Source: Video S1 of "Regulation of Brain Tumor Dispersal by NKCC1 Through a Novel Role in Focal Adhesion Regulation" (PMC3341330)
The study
The authors use primary human glioblastoma cells, grown from patients' tumours, to test what the ion transporter NKCC1 (which carries sodium, potassium and chloride across the plasma membrane) does in cell migration and invasion. They block it with a drug or shRNA, and study migration, adhesion to the substrate and the position of the protein in the cell.

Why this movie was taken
It is part of the description of where NKCC1 sits in living cells. NS 318 glioblastoma cells were transfected with NKCC1 fused to EGFP (green: the tagged transporter) and plated on a transparent surface with nanoscale parallel ridges and grooves, made to mimic features of the extracellular matrix; such surfaces were laminin-coated in the migration assay. No drug or knockdown is mentioned for this movie. Single panel, 42 frames; the printed clock runs from 00:00:00 to 13:40:21 (h:min:s), so about 20 min per frame. Scale bar 30 µm. The groove direction and the microscope used are not stated for this movie.

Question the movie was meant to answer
Where in the cell is NKCC1-EGFP found over time on a nanopatterned surface, and does its distribution change?

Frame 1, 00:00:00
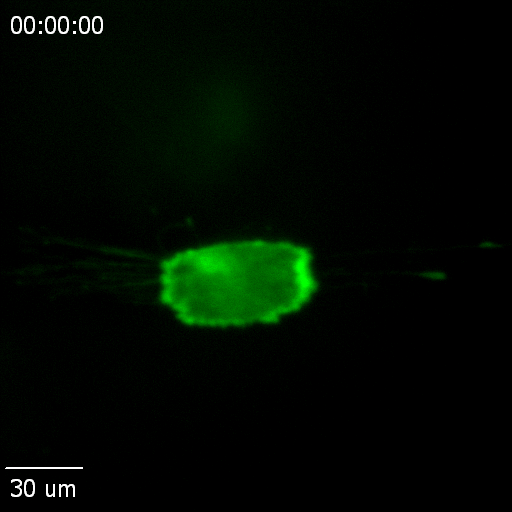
This is a patient-derived glioblastoma cell making NKCC1-EGFP, a transporter that uses the inward sodium gradient to bring in one sodium, one potassium and two chloride ions together. Water follows, so NKCC1 helps the cell set its volume and regain it after shrinking. To migrate, such a cell must also extend its front, grip the substrate and release its rear, and the ridges and grooves offer tracks for this. The movie asks whether the transporter is spread evenly over the membrane or gathers at particular places as the cell moves.

At the start, much of the tagged NKCC1 is at the cell surface, where it can work: it outlines the roughly 60 µm body in a beaded rim, probably small membrane folds or ruffles. The rim is already uneven, thickest and brightest at one end. Folded, overlapping membrane could add to that signal. A diffuse patch inside is probably transporter in the Golgi or recycling endosomes, which tagging and overexpression may exaggerate.

Thin labelled fibres leave both ends along one axis, probably that of the grooves. Those beyond the bright end are sparse, two with swollen tips; the opposite end has a denser fan. They could be protrusions or retraction fibres, so one frame cannot tell front from rear.

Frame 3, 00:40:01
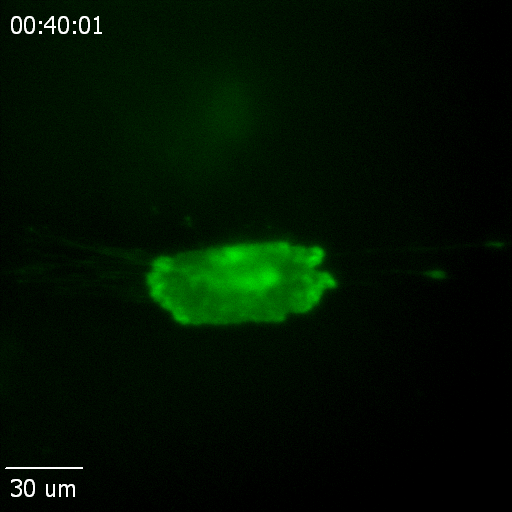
The cell is spreading along the probable groove axis rather than migrating: the body lengthens from about 60 to 74 µm as both ends advance, while its width hardly changes. The initially brighter end moves first, and the opposite end gains most of its ground in the second 20 minutes. Actin polymerisation probably drives this, with the ridges restraining sideways spreading.

NKCC1 remains at both advancing ends, but the concentrated band at the first end breaks up into patches across two lobes separated by a notch. Unfolding of ruffled membrane could spread the transporter this way without any loss from the surface. A second, central patch also appears, probably transporter in the Golgi or endosomes, though folded upper membrane or a focus shift could contribute.

The swollen fibre tips scarcely move, suggesting anchorage, and the body advances over the bases of the opposite fan. Respreading along old retraction fibres would fit, but no front or rear is established yet.

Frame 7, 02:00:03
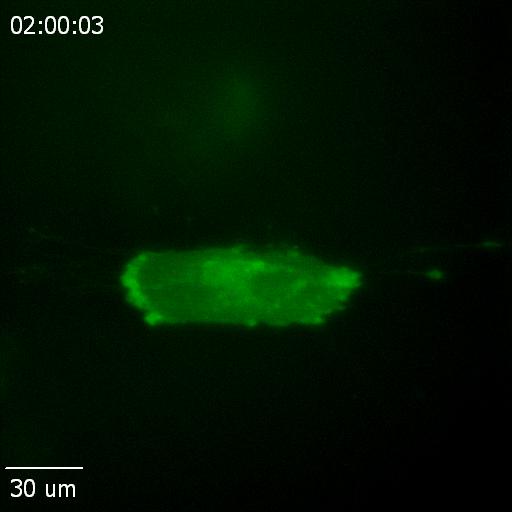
The cell is still elongating in both directions, so it has not yet polarised for migration. Each end advances about 10 µm, fairly steadily, taking the body from about 74 to 93 µm while its width stays near 31 µm. This further supports grooves guiding protrusion. The initially brighter end loses its notch and upper shoulder and tapers to one tip, while the opposite end stays broad.

NKCC1 now marks both advancing ends more strongly than the flanks: a band rebuilds along the broad end, and a patch gathers at the tip by 01:40. Local delivery or retention could do this, but so could ruffled membrane.

The central patch of the last note condenses into a compact spot by 01:00, then fades to little by 02:00, making a ruffle or endosome cluster likelier than a stable Golgi. The broader haze that remains borders a dark oval, probably the nucleus, and fits Golgi or ER better.

The swollen fibre tips remain fixed, supporting anchorage.

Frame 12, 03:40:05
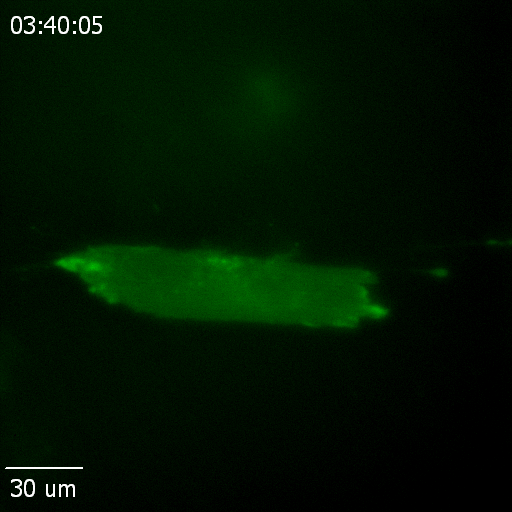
The cell is still stretching in both directions, but the broad end now leads. It gains about 26 µm, fastest after 02:40, while the other end stalls until 03:20 and then pushes out one corner by about 8 µm. The body reaches roughly 129 µm with little narrowing. Neither end retracts, so this is biased spreading, not yet migration.

NKCC1 follows the changing protrusions. At 02:20 the broad end carries a bright arc set behind its edge, probably membrane folding back as a ruffle; the arc disperses by 02:40, and by 03:00 a labelled point emerges at one corner. The stalled end loses its tip patch and broadens, then regains signal at its rim by 03:20 and at its new corner point. Ruffling could explain much of this, though local trafficking remains possible.

The leading point grows toward a remaining fibre, supporting respreading along old tracks. The perinuclear haze and dark oval fade, perhaps through flattening or focus; a granular patch near one flank persists, plausibly Golgi or endosomes.

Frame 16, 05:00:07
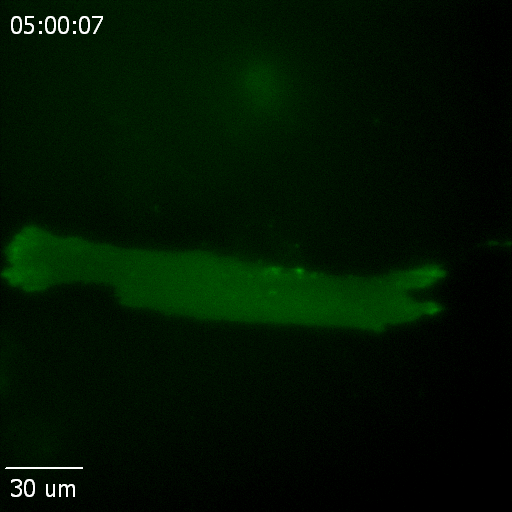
The cell is still being stretched from both ends, now about equally, so the broad end has lost its lead. Each end advances 20-22 µm and the body reaches about 172 µm, narrowing slightly at its middle. The broad end's point fans into a lobe by 04:40. Between 04:40 and 05:00 one flank behind it draws in by about 6 µm, leaving a neck. This first clear local retraction probably reflects actomyosin tension and lost adhesion.

The opposite end forks into two prongs. One grows up to the swollen fibre tip, which has stayed fixed, and covers it by 05:00. This is the best evidence yet that old anchored fibres serve as tracks, but the frames cannot tell whether the cell has taken the tip back or only spread over it.

NKCC1 stays at both fronts: it spreads from the concentrated point into a fainter rim on the lobe, and marks both prong tips. Since 00:00 the cell has roughly doubled its spread area, while its total NKCC1 signal has fallen only about 13%, so the dimming is mostly the same transporter spread through a thinner, wider sheet. The granular patch shifts roughly 20-25 µm toward the forked end and breaks into spots at the flank, making mobile endosomes or surface folds likelier than the Golgi suggested earlier.

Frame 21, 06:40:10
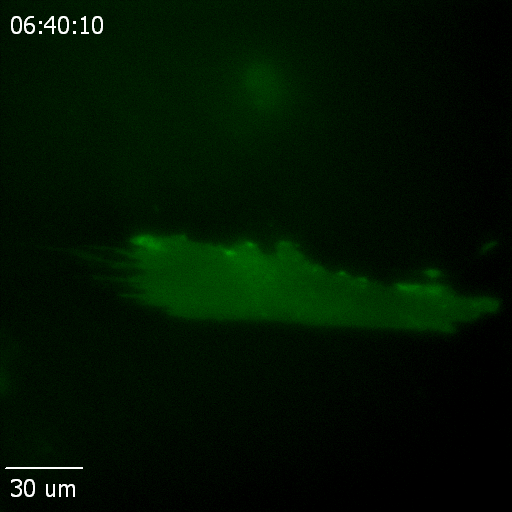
The cell has now polarised and begun to migrate: the forked, initially brighter end becomes the front and the lobed end the rear. After crossing the field edge at 05:20, the lobe notches, thins into strands by 05:40, then collapses. The rear body edge ends about 50 µm back, while the front advances about 20 µm, mainly through one prong and slowing after 06:20. The body shortens from about 172 to 142 µm and thickens at the rear, suggesting that actomyosin tension has overcome rear adhesion.

The retreating edge leaves thin fibres along the axis, directly showing that retraction can make a fan like the one at the start. At the front, the other prong withdraws but leaves the old swollen tip standing within about 3 µm of its original place, so the prong had covered it without removing it. The second swollen fibre ahead of the cell behaves differently: from 06:00 it swings round until it points obliquely back toward the leading prong, as if a thin link were being pulled.

NKCC1 leaves the lobe's rim and marks the leading prong until 06:20, then dims there as the prong slows. It also brightens at a retreating rear corner at 05:40, and by 06:40 at another rear corner, a scalloped flank and the shrinking prong's base. It is therefore not confined to the front; folding membrane could brighten these sites, as could trafficking.

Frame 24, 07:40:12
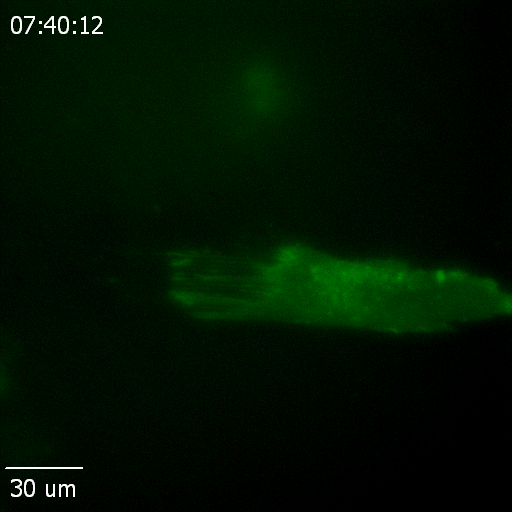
The cell is hauling its rear forward, and the retraction strips the rear down to anchored fibres. The continuous body edge withdraws by roughly 50 µm, mostly after 07:00, as the rear sheet splits between strands. From 07:20 the strand tips stay fixed while the body pulls away, leaving fibres about 35 µm long by 07:40. Actomyosin contraction working against surviving adhesions probably explains this, with the strands following the probable groove axis. The swollen, labelled tips resemble those at the start, supporting a retraction origin for the first fan.

At the front, the tilted second fibre vanishes by 07:00, leaving only a faint dot at its old site. It was probably released and reeled into the cell, so old anchors can fail. The first swollen tip stays put, and by 07:20 the widening flank has spread around it, making it a bright flank spot. The front narrows to one tapered tip that reaches the field edge by 07:20, so its further advance cannot be measured.

NKCC1 brightens again at this leading tip as its advance resumes at 07:00. It loses its bright rear-corner patch, and some stays in the fibres. A granular zone builds up in the mid-body from 07:00 and is brighter by 07:40, perhaps endosomes or Golgi, though shortening could thicken or fold the cell there.

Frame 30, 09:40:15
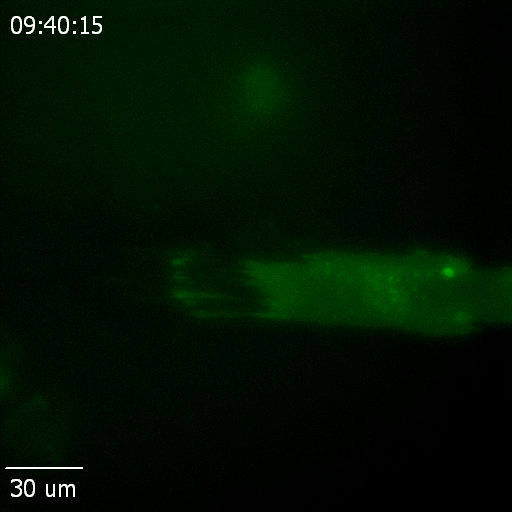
The cell has stopped withdrawing its rear and is respreading while its body contents keep moving forward. After perhaps 5 µm more retraction by 08:00, the rear edge creeps about 10 µm back along the anchored fibres. Their shafts thin and fade, yet their tips stay fixed, so some adhesions still hold. Contraction has probably eased, or protrusion now outpaces it.

At the front, the tapered tip becomes a roughly 20 µm wide band crossing the field edge. Behind it, one flank shoulder advances about 18 µm; the opposite corner extends until 09:20, then blunts.

NKCC1 fades from much of the visible rim and looks more even, as expected if folds flatten, though bleaching could contribute; the true leading edge is out of view. The granular zone travels about 20 µm forward behind a darker oval, probably the nucleus, favouring Golgi or endosomes over the folding considered at 07:40. The bright flank spot holds the place of the old swollen fibre tip to within about 3 µm until 09:20, while the shoulder overtakes it. Its signal above its surroundings rises about 1.6-fold from 07:40. It is therefore probably that tip, still gripping the substrate as membrane folds or gathers around it; by 09:40 it may be starting to move forward.

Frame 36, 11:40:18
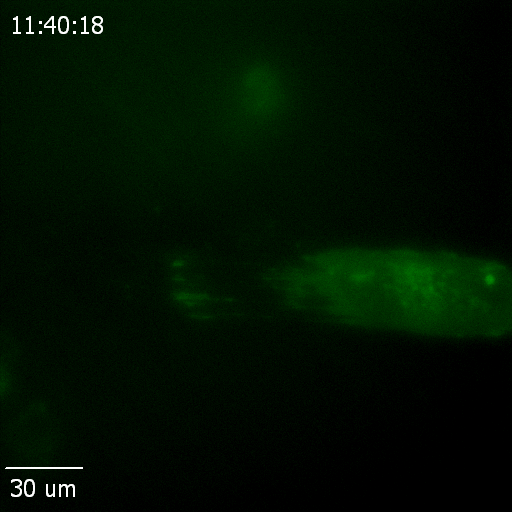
The cell ends its rear respreading and resumes forward migration, hauling its body along first and its rear later. The granular zone and bright flank spot move forward about 12 and 16 µm, while the shoulders advance to the field edge and widen the visible front. The rear edge nearly holds until 10:40, although its lower flank is already drawing in, then retreats. By 11:40 the rear sheet has thinned into streaks, with the continuous body about 20-25 µm further forward. Protrusion probably stretched the cell until actomyosin tension overcame rear adhesion.

The old rear fibre tips stay fixed, but most of their shafts fade into fragments. A faint thread beside one flank still reaches toward the body, so NKCC1-bearing membrane is probably being left behind without every link having broken.

The flank spot, probably the old swollen fibre tip, held its place for hours but now travels with the body at about 8 µm per hour. Its grip on the substrate has apparently been lost, and the cell carries it along in an internal compartment or on its surface. The granular zone brightens by 11:40 and another patch appears behind it, fitting Golgi or endosomes, though thickening or focus may contribute. NKCC1 forms no strong band on the visible rim; the leading edge remains out of view.

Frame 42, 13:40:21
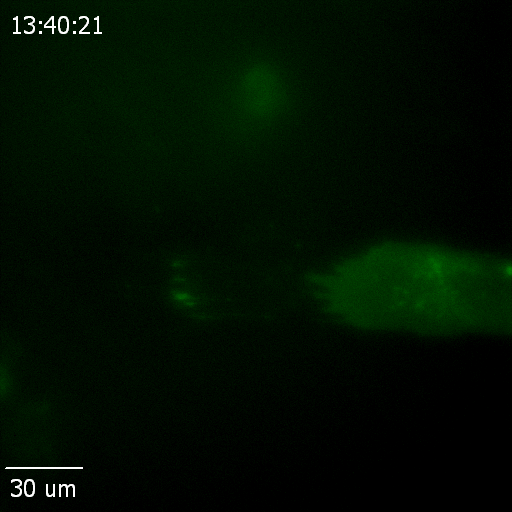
The cell keeps moving forward slowly, but its rear is still able to protrude. The streaky sheet rounds up into a bulge at one rear corner by 12:00. By 12:20 this corner sends a narrow arm with a swollen tip roughly 25 µm backward. The arm is withdrawn by 13:00, probably because it failed to form lasting adhesions against actomyosin tension. By 13:40 the rear is rounded, with short streaks along the probable groove axis, and the continuous edge is only about 8 µm further forward.

NKCC1 brightens at the corner bulge and arm tip, then in small flank folds at 13:20, and fades as each subsides. It therefore accompanies transient protrusions even at the rear; folded membrane or local trafficking could explain this.

The granular zone stretches into a streak along one flank by 12:40, then scatters, favouring mobile endosomes or a reshaping Golgi. It and the bright flank spot advance about 7 µm, which takes the spot to the field edge by 13:20.

The old rear fibre tips stay fixed. Very faint threads still span most of the gap to the body around 12:20-13:00 and are broken or lost by 13:40, so detachment is late and perhaps incomplete. The tips keep their NKCC1 signal while the brightest one becomes compact, perhaps membrane rounding up at an anchor. With the leading edge out of view, NKCC1 enrichment at the front cannot be judged here.

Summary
This glioblastoma cell migrates by stretching along one axis, probably the grooves, then releasing and hauling in its rear. In the study's companion movie on such a surface, unlabelled NS 318 cells also lengthen and move along the stated groove direction. From 00:00 to 05:00 both ends extend and the body lengthens from about 60 to 172 µm, probably through actin-driven protrusion with sideways spreading restrained. Between 05:20 and 06:40 it polarises: the initially brighter end becomes the front, while the opposite lobe collapses. Actomyosin tension overcoming rear adhesion probably explains this and the further retraction to about 08:00. The rear then respreads slightly until 09:40, retreats again by 11:40, and sends out a brief backward arm around 12:20.

NKCC1 imports sodium, potassium and chloride, with water following, so it could support local volume changes during these steps; the movie does not measure that. The tagged transporter starts as a strong, uneven rim, follows changing protrusions, and later looks more even over the visible body. Some remains at fixed fibre tips behind the cell, while an older tip ahead of the cell is overrun and later carried along.

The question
The movie answers this partly. NKCC1-EGFP is found at the cell surface, in internal patches that are probably Golgi or endosomes, and in trailing fibres. Its distribution clearly changes: the rim is strongest at one end at 00:00, both ends are marked at 02:00, and prong tips are marked at 05:00. The leading prong is marked until 06:20, dims at 06:40 as it slows, and brightens again at 07:00, so enrichment at extending ends is supported. It is not exclusive, because rear corners are bright at 05:40 and 06:40, as is a rear arm at 12:20. From 07:20 the front crosses the field edge, so 09:40 and 13:40 cannot test persistent enrichment.

Between 00:00 and 05:00 spread area roughly doubles while total signal falls about 13%, so most dimming is dilution by spreading and flattening rather than bleaching. Without a membrane reference, folding cannot be separated from trafficking. In the companion confocal movie of a cell on a flat surface, NKCC1-EGFP is bright in ruffles and dimmer in the flat sheet between them, as folding would predict, and it also marks the trailing process.

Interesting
1. The cell seems to take back an old fibre tip. One swollen tip stays fixed from 00:00, is covered by a prong at 05:00, reappears as the prong withdraws, is surrounded by the flank at 07:20, and moves forward with the body after 09:40. The other forward fibre is pulled askew and vanishes by 07:00. Continuity is well supported by position, but frames are 20 min apart and internalisation is a guess; an upper-surface fold is the alternative. A membrane dye with an outside-only quencher and faster confocal imaging would test it.

2. Rear fibre tips keep NKCC1 until 13:40 while their shafts fade, with faint threads still visible around 13:00. This could be passive loss or migrasome formation, which occurs at retraction fibre tips and has been reported in glioblastoma cells (PMC10826056). Anchorage is well supported, late detachment is plausible, and migrasome identity is a guess. Tetraspanin-4 and integrin markers with electron microscopy would test it.

3. The end with more NKCC1 at 00:00 becomes the front hours later, but this is weak evidence that enrichment sets polarity. The patch at 01:40 precedes a stall of that end, and the lobe is still marked shortly before it collapses. Enrichment may accompany protrusion rather than predict it. Many cells imaged with a membrane reference, then bumetanide or local NKCC1 inhibition, would separate prediction from cause.

